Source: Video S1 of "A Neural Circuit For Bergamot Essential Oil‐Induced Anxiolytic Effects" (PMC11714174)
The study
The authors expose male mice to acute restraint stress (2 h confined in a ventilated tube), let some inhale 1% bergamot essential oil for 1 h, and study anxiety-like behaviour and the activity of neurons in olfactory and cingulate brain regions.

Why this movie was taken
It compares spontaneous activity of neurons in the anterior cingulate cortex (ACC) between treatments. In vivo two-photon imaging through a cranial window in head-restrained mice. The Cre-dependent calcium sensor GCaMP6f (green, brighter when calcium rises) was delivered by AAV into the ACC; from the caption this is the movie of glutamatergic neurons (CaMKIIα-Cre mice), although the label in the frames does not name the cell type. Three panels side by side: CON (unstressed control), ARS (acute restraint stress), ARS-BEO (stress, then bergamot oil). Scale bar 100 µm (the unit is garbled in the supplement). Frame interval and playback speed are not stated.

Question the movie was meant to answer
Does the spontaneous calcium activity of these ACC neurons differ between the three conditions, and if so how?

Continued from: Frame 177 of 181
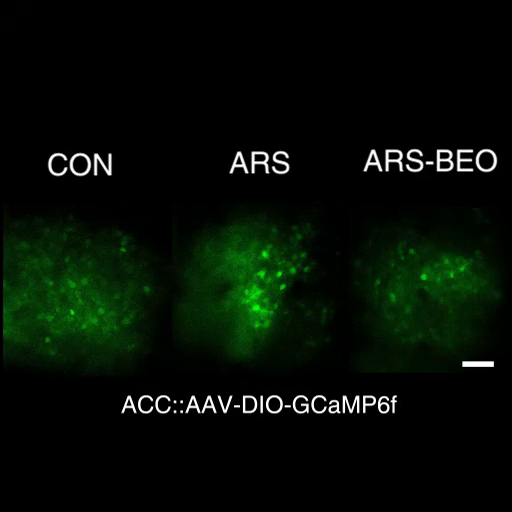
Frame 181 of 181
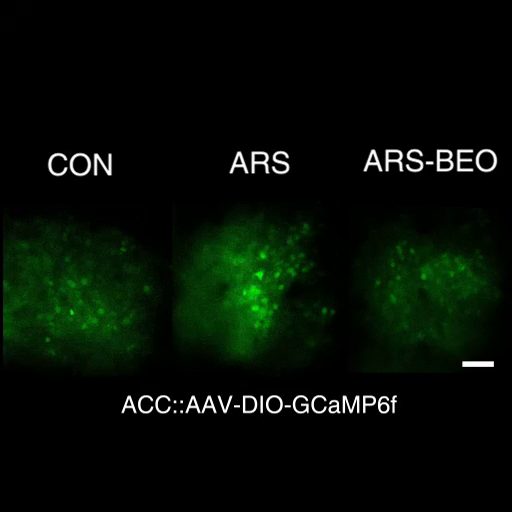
The stressed network ends the movie with its last broad episode decaying. In ARS, the gap-edge soma fades gradually from its burst, and the outward row and cluster core dim with it, consistent with calcium clearance. In the final frame one angular soma in that row brightens by about a third. The core and haze rise in the same frame, by less, and outlines change slightly, so a fresh spike burst is possible but movement cannot be excluded. A neuron beyond the dark gap becomes clearer over the last frames; cells there have come and gone with movement before, so that is weak evidence of firing.

In ARS-BEO, the brightest inner cell and the fine process fade, leaving the group dimmer, though a few separate somata become more distinct. CON neurons mostly weaken around the persistently lit central cell.

Across the movie, ARS has the brightest flares and the most repeated field-wide brightening, but its broad episodes mostly begin or change as the brain moves. Single neurons fire convincingly in all three fields, and ARS-BEO is not clearly quieter than ARS once its dimmer baseline is considered. Deciding whether stress raises ACC firing and bergamot lowers it needs depth-corrected, baseline-normalised traces from several mice.

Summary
Pyramidal neurons of the anterior cingulate cortex excite one another while interneurons normally keep firing sparse. GCaMP6f brightens as spikes admit calcium and fades as it is cleared. Frame interval is unknown, so times are frame numbers.

In ARS, single neurons fire convincingly. One soma beside a dark gap rises at least about 1.8-fold within a few frames at about 11, 49, 78, 88, 131, 153 and 174, then fades over several frames. Broad brightening centred on the cluster recurs near 18–22, 64–70, 92–101, 121–127, 134–145, 155–160 and 170–175. The first four start as cell outlines change, and the later ones occur amid repeated shifts, so the brain was moving relative to the focal plane. After frame 92 the ARS field never fully returns to its earlier depth. Excitation may add to these episodes, but their breadth is not a measure of recruitment.

CON makes the same kind of jump at 76–95, with field-wide brightening as large as in ARS; outside it, single neurons flare. ARS-BEO holds stillest until about 140, then drifts. Its neurons fire in turn, with a local group brightening together near 68–72.

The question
Not answered by this movie. By eye, ARS is brightest and changes most, but much of that is a brighter, hazier baseline and movement. Frames 42–62, when all three fields held still, are the fairest stretch. Of the 60 most prominent cell-sized spots in each field, 13 in ARS, 21 in ARS-BEO and 12 in CON rose by at least 30% of their own baseline within three frames; 9, 11 and 4 rose by at least 50%. On that rough measure CON is lowest for large rises, as expected if stress excites these cells, but ARS-BEO is not lower than ARS. The brightest individual flares are in ARS, though absolute brightness depends on expression and depth.

Other work supports the stress half of the idea: pyramidal neurons in the mouse ACC become more excitable after acute restraint (PMC12332262). Here each condition is one field, presumably from one mouse, the same neurons were not followed before and after treatment, and the movie has no stressed field given a control odour. Group data could still show an effect that this example does not.

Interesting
1. The ARS gap-edge soma bursts about seven times at irregular intervals, sometimes alone (49, 78, 88) and sometimes as the field brightens (174). Repeated bursts outside broad episodes suggest its own strong input or intrinsic excitability rather than network waves. High confidence that it fires, low on why. Test: record it electrically, and see whether restraint increases burst number in the same cell.

2. Broad episodes coincide with movement in ARS, CON and, in the companion movie of GABAergic neurons, with changed cell patterns too. Elsewhere, correcting depth shifts changed the apparent link between activity and running (PMC7318612). Movement could create the signal or accompany arousal that truly excites ACC. Heavy viral expression is a less likely cause: aberrant calcium waves seen in hippocampus were not found in neocortex or with Cre-dependent GCaMP (PMC11265795). High confidence in the coincidence, low in the cause. Test: add a calcium-independent red marker and film the mouse's body.

3. The ARS-BEO field shows the least sideways movement in both movies. Bergamot might calm the mice so that they struggle less, which would lower apparent activity without acting on ACC synapses; a firmer window would do the same. Low confidence. Test: measure body movement under bergamot and control odour, and compare ACC activity only during stillness.

